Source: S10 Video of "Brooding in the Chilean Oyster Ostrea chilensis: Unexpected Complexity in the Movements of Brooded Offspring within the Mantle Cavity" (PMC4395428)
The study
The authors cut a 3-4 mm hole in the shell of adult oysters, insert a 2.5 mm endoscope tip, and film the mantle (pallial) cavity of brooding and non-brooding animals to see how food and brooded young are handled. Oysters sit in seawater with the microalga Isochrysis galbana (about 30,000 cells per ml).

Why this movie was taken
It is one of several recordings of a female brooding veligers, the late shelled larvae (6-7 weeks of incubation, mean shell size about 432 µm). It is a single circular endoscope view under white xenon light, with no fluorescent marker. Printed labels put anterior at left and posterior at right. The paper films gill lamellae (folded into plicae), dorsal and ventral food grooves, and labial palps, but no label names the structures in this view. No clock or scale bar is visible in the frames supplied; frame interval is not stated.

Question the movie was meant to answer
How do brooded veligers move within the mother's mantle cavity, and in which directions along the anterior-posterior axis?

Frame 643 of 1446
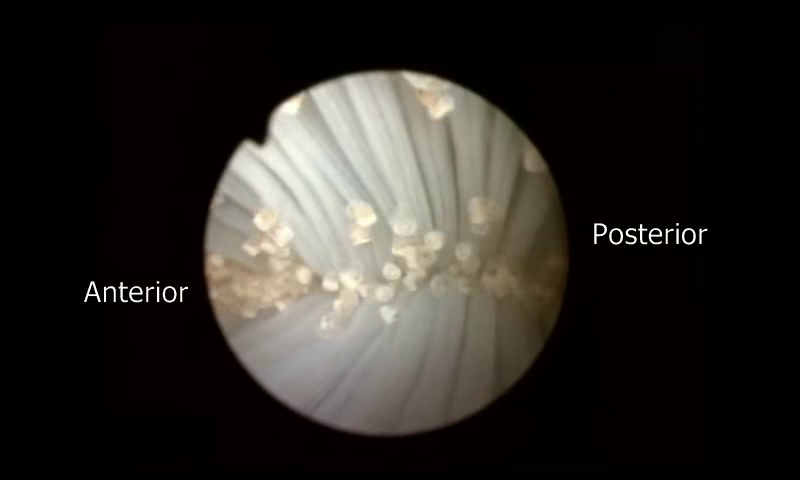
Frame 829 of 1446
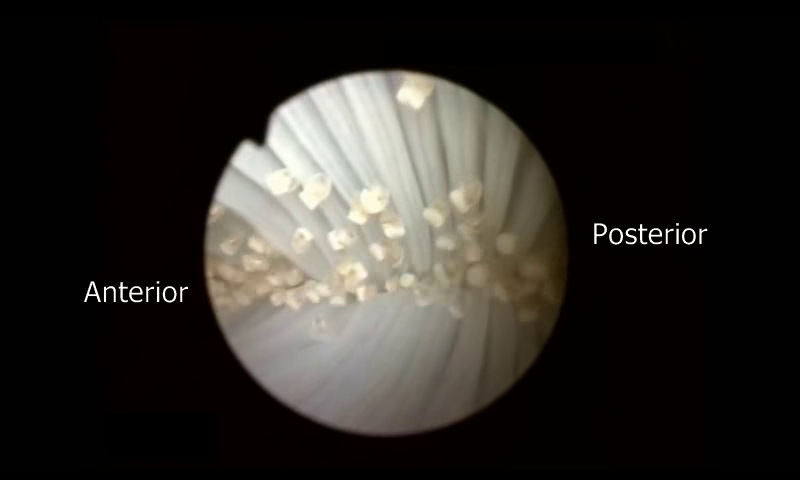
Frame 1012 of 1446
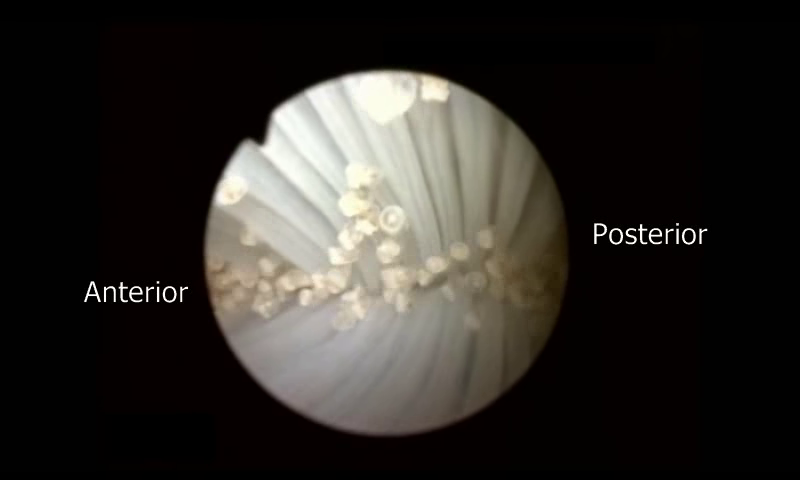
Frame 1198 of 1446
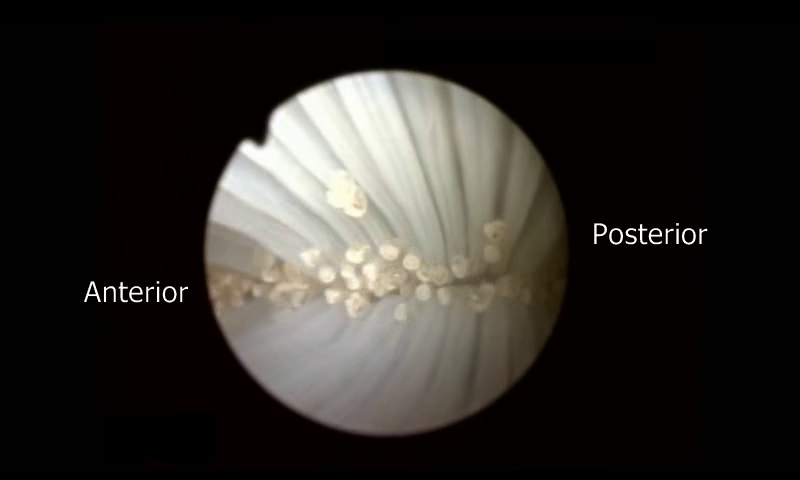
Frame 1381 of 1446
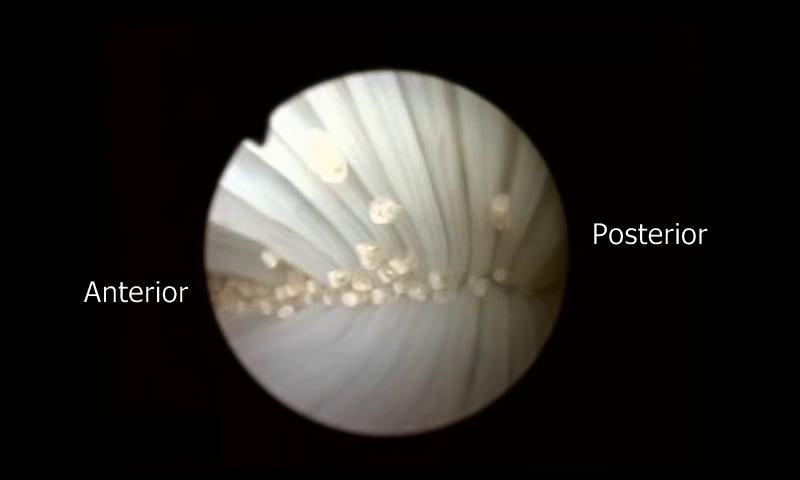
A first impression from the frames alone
Net veliger transport reverses from posterior to anterior within one recording, with no obvious gill jerk. Seen: larvae move posteriorly past the plicae until about 785. They stall or move both ways around 829-1012, then mostly go anteriorly to the end. Larvae well above the groove turn as well as those in it. Known: ciliary food tracts in oyster grooves generally run anteriorly and are not expected to switch direction. Inference: the overlying water flow, or the larvae's swimming, changed. The caption describes only counter-current dispersal, so a two-way, time-switching path is not explained.

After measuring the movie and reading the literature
Mother oyster's larval back-flow fades, then reverses
In one continuous stretch of film of one mother oyster, her brooded larvae first drift tailward, slow down, and then drift back toward her mouth, most simply because a short-lived back-flow ends and the usual mouthward transport takes over, although the cause was not tested.

What was not tested comes first: no bead, dead-larva, valve or ciliary record exists, so the cause is inferred, and the reversal is a single event in one female.

The reversal itself is seen. After subtracting slow gill motion, veligers near the groove move posteriorly at up to 7.7 px per unique frame around 631-660, slow to about zero after 1020, and run anteriorly at 2-3.4 px for most of the rest. In a second tracker laid along the groove, 261 of 288 moving windows go posterior at 601-720 and 29 of 178 at 1321-1440. Kymographs show the slopes flip. No large cut follows frame 460, and the lamella moves under 2 px per step after 500. The change is not smooth: speed rebounds at 931-990 and the anterior drift lapses near 1261-1290.

Most of the biology is known. The source paper says grooves carry young to the palps and that the mother sporadically sends them back with a countercurrent that is 'not constant'. The film opens with larvae packed anteriorly; the gill jerks and a cloud of veligers arrives. What follows is best read as one countercurrent bout ending and anterior transport resuming. Speed ratios of 1.7-2.3 resemble the paper's 2.0, a weak check.

Of four other movies measured, one, S11, also changes sign, with non-swimming embryos. S1, S6 and S2, without a countercurrent, stay anterior throughout. Swimming is thus not needed in S11, but it is not excluded in S10.

One measurement goes against the simple account. If groove transport merely shows through as the overlying stream fades, the groove should turn first, as in S11. In S10 it turns last: at 961-1020, 86 of 108 movers at the groove strip still go posterior, but only 4 of 158 lying 50-90 px above it. A sparse row over the lower lamella was already anterior. A stream running along the groove is possible but untested, and S11 does not repeat it.

The reader's interpretation is partly supported: a change of flow is likely, but an intermittent current ending is expected from the text, so it is not unexplained. Figs 1, 7 and 11 give arrows and means, no time course. Left as new is the timed switch and its staggered order, in one recording. Identification of the groove as dorsal rests on likeness to the labelled S11.

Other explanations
1) Endoscope or tissue drift: 0.02. Motion subtracted, under 2 px per step after 500; larvae at different heights move in opposite directions in the same frames. 
2) Splice or edit: 0.03. No large jump after 460 and a gradual change; edits before 481 not excluded. 
3) Veligers swim back: 0.12. For: veligers swim; neighbours sometimes differ. Against: embryos the paper calls non-swimming also switch in S11. That is a different stage, so swimming in S10 is not excluded. Untested. 
4) DFG cilia reverse beat: 0.05. For: the near-groove strip itself runs posterior in S10 (261/288 at 601-720) and early in S11. Against: no cilia resolved, and overlying flow would drag larvae the same way. Untested. 
5) Gape change or disturbance by hole and endoscope, rather than a dedicated maternal behaviour: 0.08. For: jerks come just before the S10 bout. Against: in S11 posterior motion above the groove is weaker soon after jerks (+0.27 within 20 frames, +2.2 to +2.4 beyond 60). The jerk threshold was fixed, so weaker movements are not tested.

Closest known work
Nearest, and the only paper opened: PMC4395428, the source. Same: intermittent posterior countercurrent, anterior groove transport, palp-inhalant cycle, simultaneous two-way movement (S11, embryos). Left as new: a time-resolved switch in one veliger recording, and the groove strip turning after the larvae above it. Its ref 16 (earlier endoscopy of O. chilensis veligers) was not opened; it is known here only through the source's summary of a cyclical movement. Five searches gave no other paper on flow reversal of brooded oyster larvae; hits were not opened. Older and closed literature is not excluded.

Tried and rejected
Tissue drift and splicing were measured and rejected for 481-1444. A jerk-driven pump was tested in S11 and not supported. The staggered turn was retested with smaller windows along the groove because row y313 seemed to contradict it; it held at offsets 0 to +16 px. The curve's zero lies some 15 px above the visible lamella edge, so 'groove' here means that strip. No um/s values are claimed: no frame rate and a resampled file. A check failed on an argument and a check returned nothing; both were replaced. Frames before 481 are outside the speed statistics because of jerks and blurred near-lens larvae. A check, not tissue-corrected, gave S10 -1.9 to -5.1 in seven tenths, then +0.3, +0.9, +2.1 (anterior positive). S11 was measured on every second pair of kept frames, horizontal motion only.

